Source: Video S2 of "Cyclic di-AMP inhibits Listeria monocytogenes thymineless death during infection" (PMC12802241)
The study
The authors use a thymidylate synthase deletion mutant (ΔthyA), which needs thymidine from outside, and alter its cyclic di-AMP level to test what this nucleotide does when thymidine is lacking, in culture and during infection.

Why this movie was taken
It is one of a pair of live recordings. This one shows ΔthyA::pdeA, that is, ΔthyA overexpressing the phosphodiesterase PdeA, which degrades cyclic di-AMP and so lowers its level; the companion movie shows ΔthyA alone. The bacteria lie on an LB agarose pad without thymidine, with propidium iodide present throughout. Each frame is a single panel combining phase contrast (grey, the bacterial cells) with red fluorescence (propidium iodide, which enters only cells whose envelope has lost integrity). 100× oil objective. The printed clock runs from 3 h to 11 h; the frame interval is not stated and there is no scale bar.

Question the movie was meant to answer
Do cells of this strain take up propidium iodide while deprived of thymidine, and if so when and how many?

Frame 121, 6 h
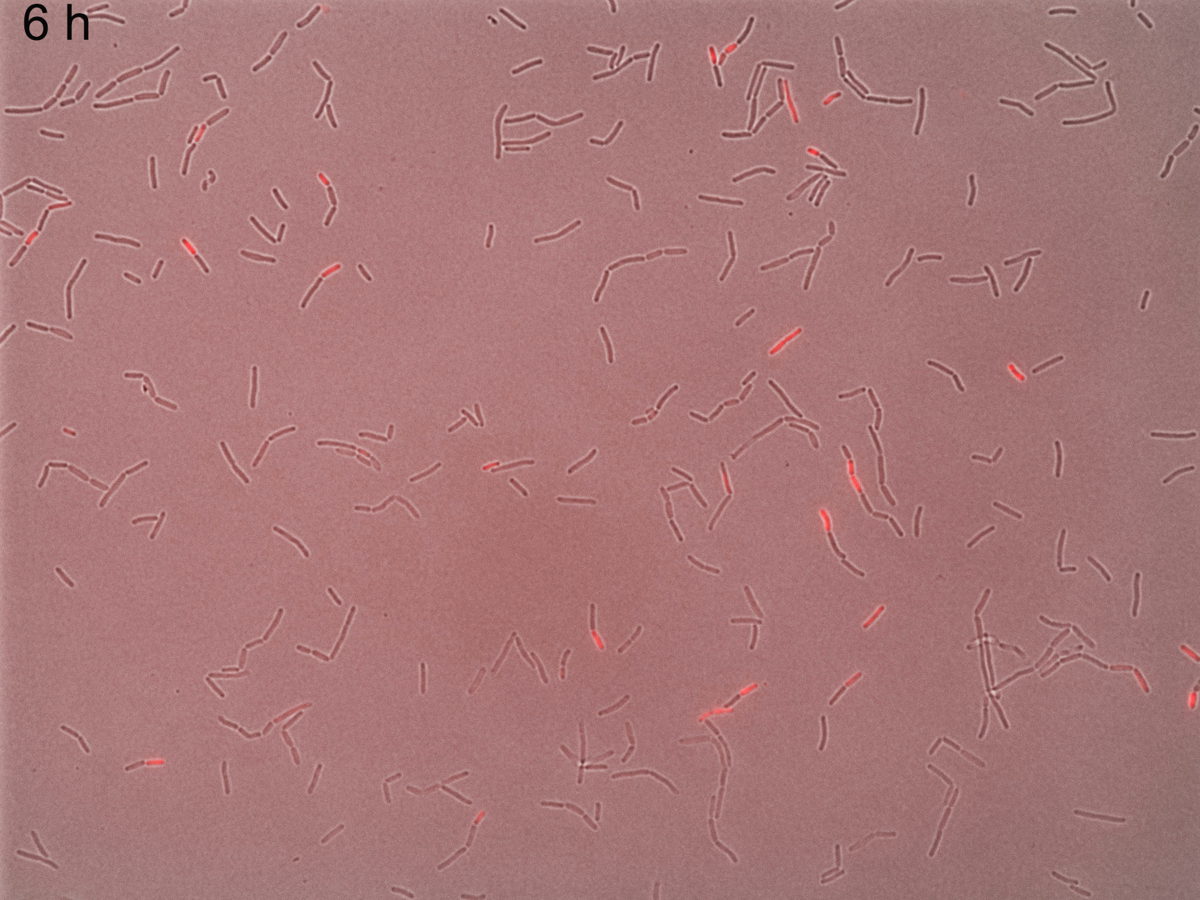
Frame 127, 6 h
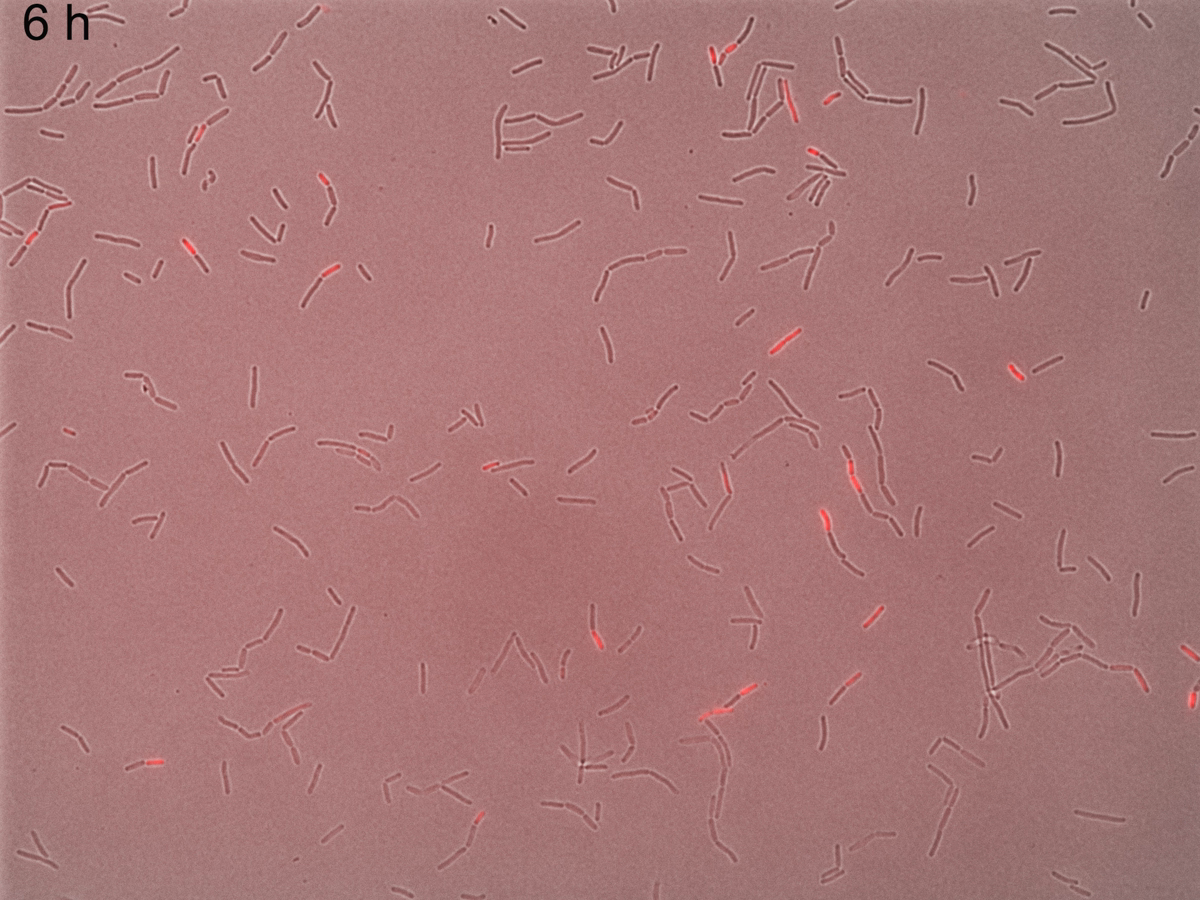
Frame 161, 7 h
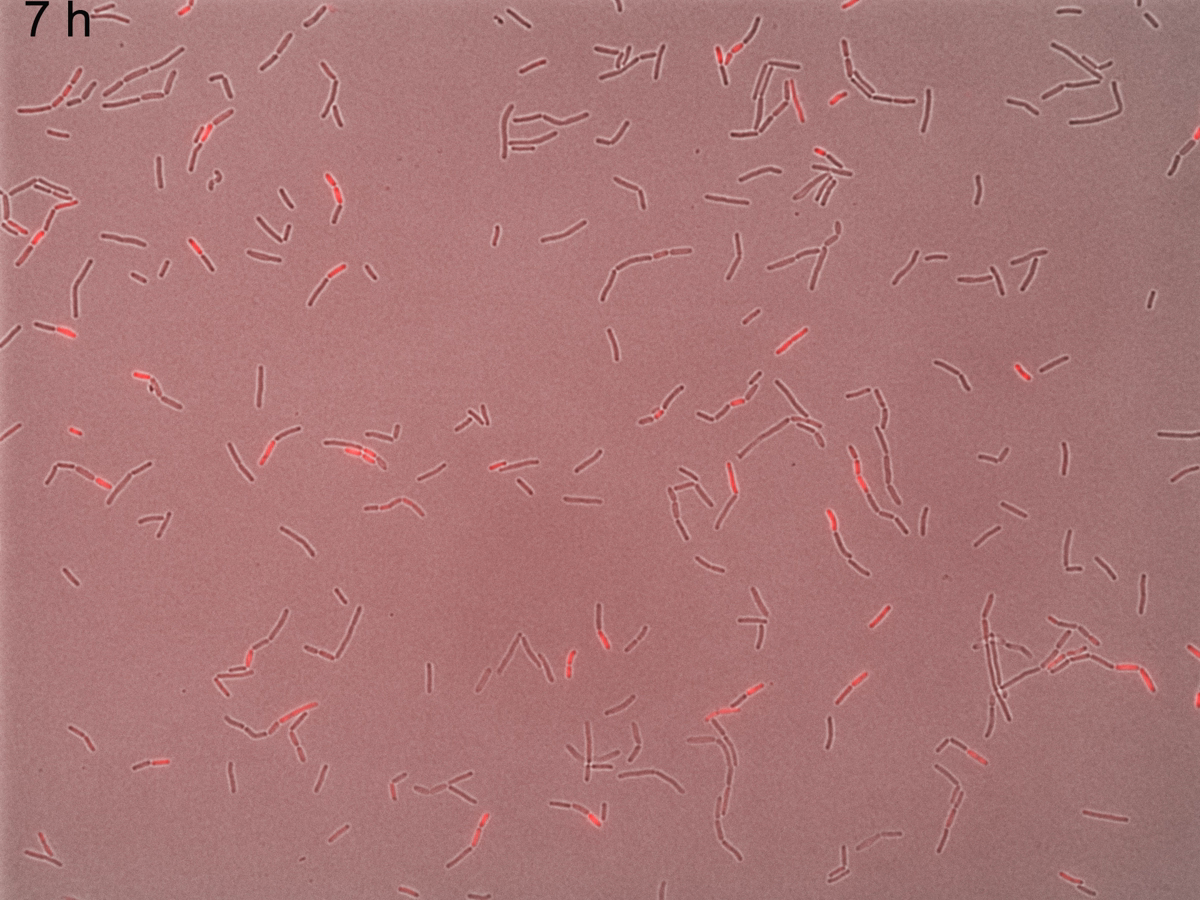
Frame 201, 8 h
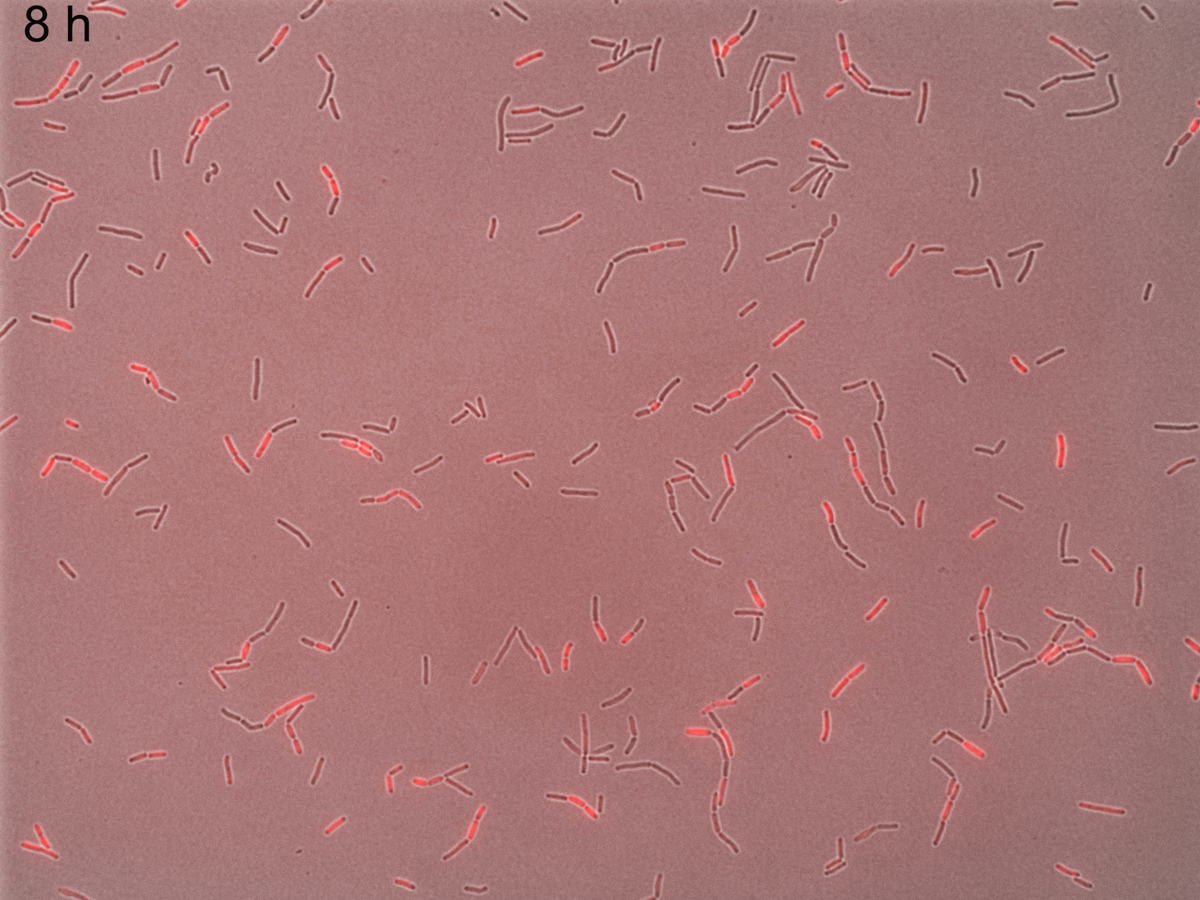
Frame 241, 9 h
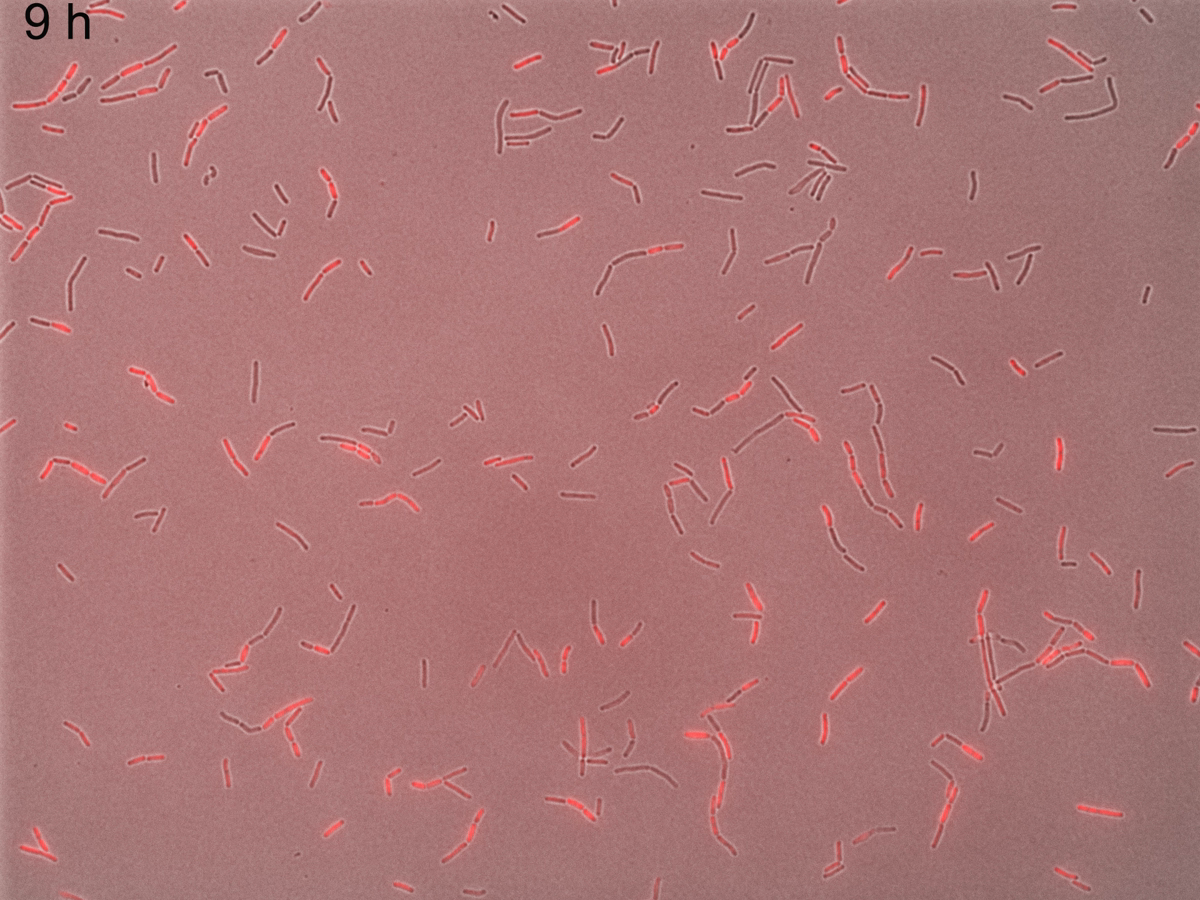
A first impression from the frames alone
Rods contract before they admit propidium iodide. By 7 h about two in five still-unlabelled rods had lost more than 5% of their length. About 40% of these were labelled an hour later, against 15% of rods that kept their length (measured in earlier notes). Known physics: a turgor-stretched wall recoils when pressure falls. Inference: small solutes, perhaps potassium, leave through a lesion too small for the dye, so envelope failure has at least two stages. This order is not the obvious one if excess turgor simply bursts the membrane. It also means dye entry dates a late event. The same contraction could come from active solute release through mechanosensitive channels.

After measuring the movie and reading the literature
Dying Listeria shrink before staining brightly
In one movie of thymidine-starved, low-cyclic-di-AMP Listeria, 103 of 135 rods that became dye-positive had already shortened by more than 5% in an earlier hourly image, 32 shortened in the same image and none afterwards, as if pressure is lost before the membrane is leaky enough for strong staining.

First, what cannot be tested here: the movie is eight images, about hourly, each held for forty frames, with no measure of solutes, voltage or pressure. Order within an hour, and cause, are out of reach.

A Listeria rod is held stretched by internal pressure; if pressure falls, the wall recoils and the rod shortens. Propidium iodide instead reports a membrane open to a bulky dye. The first reader claimed that in starved ΔthyA::pdeA cells shortening comes first.

The pixels bear this out at hourly resolution. Between 6 and 7 h, 41% of 115 still-unlabelled rods lost over 5% of their length; none of 11 labelled rods did. By 8 h, 64% of 45 contracted rods crossed a low dye threshold against 8% of 62 others; at a higher threshold, 35% against 9%. Clustering and focus proxies do not explain it. Of 135 rods labelled during the movie, 103 contracted in an earlier image, 32 in the same one, none later. I tested whether a dull dye threshold creates the order: with a sensitive, concentration-corrected criterion, contraction leads in 76 of 117, ties in 40 and follows in 1.

Several results limit the claim. At 7 h only 17 to 25 of 45 contracted rods lack any excess dye; the rest may already leak a trickle. The fate link is weaker at 7-8 h, significant at the low threshold only for rods not contracted earlier (9/24 against 3/39) and not at the high one (5/24 against 4/41), and absent at 8-9 h. Some rods shrink gradually, and 7 of 111 contracted rods were never labelled.

The shortening looks like recoil. Rods narrow, and in 15 contracting end-to-end pairs the neighbours are drawn together by 78 to 92% of the expected distance, unlike a cytoplasm retracting in a fixed wall. Listeria shortens without plasmolysis under osmotic challenge. Dye filling is slow in later deaths: 2 of 56 rods are bright within the hour, against 4 of 4 at 4-5 h.

The ΔthyA companion lacks mass contraction, but of its 13 newly labelled rods 6 contracted earlier, 7 in the same image, none later. One movie per strain cannot attribute this to c-di-AMP.

Turgor loss by slow leakage is my best reading. One continuous leak, a two-stage lesion, and active solute release remain open. The source paper's Fig 2C and text report dye positivity only. Antibiotic-killed E. coli condense through nanoscale membrane defects, with dye during or after; thymineless Listeria are a new case of that kind. Minute-scale imaging with a potential dye would decide.

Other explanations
1. One slow leak, dye detected later than length (about 40%; compatible with turgor loss). For: graded dye rise, 10, 25, 42, 88 at 7, 8, 9, 11 h; 7 h excess. Against: 28 of 117 rods lag 2 h or more even at a sensitive dye criterion, though slow flux could do that too.
2. Active solute release or metabolic de-energisation with an intact membrane, dye later (about 25%). For: 17 to 25 of 45 contracted rods without excess dye. Against: faint dye in the others. Not tested.
3. Cytoplasm retracting inside a fixed wall (about 10%). Against: neighbours move together (15 pairs); Listeria does not visibly plasmolyse. For: gaps widen about 0.3 px.
4. Pad drying (about 5% for the selective contraction). Against: labelled rods in the same images do not change; ΔthyA does not do it at 6-7 h. A general late shrinkage of 1-4% in both movies may be drying.
5. Focus or edge shift (<5%). Against: controls in a check.
6. Abrupt rupture, shrinkage and dye together. Fits the 4 deaths at 4-5 h and may hide among the 32 of 135 or 40 of 117 ties.

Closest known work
Nearest: PMC8055701 (opened in part). E. coli, also B. subtilis, killed by aminoglycosides or fluoroquinolones condense through membrane nano-defects with potassium and turgor loss and cell shortening; kanamycin cells gain SYTOX mainly at lysis, after condensation, ciprofloxacin cells during it. Same: contraction by leakage as a death step, dye entry sometimes lagging. Different and left as new: thymidine starvation with low c-di-AMP in Listeria, whole-envelope shortening, per-cell order at hourly steps with dye lags up to hours.
PMC7925416 (opened in part): Listeria shortens on osmotic upshift without plasmolysis; no death or dye.
PMC8372035 (opened by keyword): turgor loss by channel gating modelled for beta-lactam lysis.
PMC5007472 (opened by keyword): time-resolved PI on single bacteria; no such order in the passages read.
Abstract openings only: PMC7857571, PMC8092236 (c-di-AMP and potassium or osmolytes); PMC4014421, PMC4408854 (thymineless death).

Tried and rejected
Focus, drift, field position as causes. Phase-to-red crosstalk: slopes -0.11 to -0.35, predicting under about 1 unit (inference). Concentration by shrinkage: removes about half the 7 h dye excess, not all. Clustering of siblings. Order as a product of a high dye threshold: earlier share falls to 66 of 122 at >2 units but reversals stay at 2. Fate test at other hours: 7-8 h unselected 38% against 19% (p 0.09) at threshold 20, 24% against 23% at 30; 8-9 h null. Swelling or paleness at 6 h does not predict contraction (depth rho 0.06).

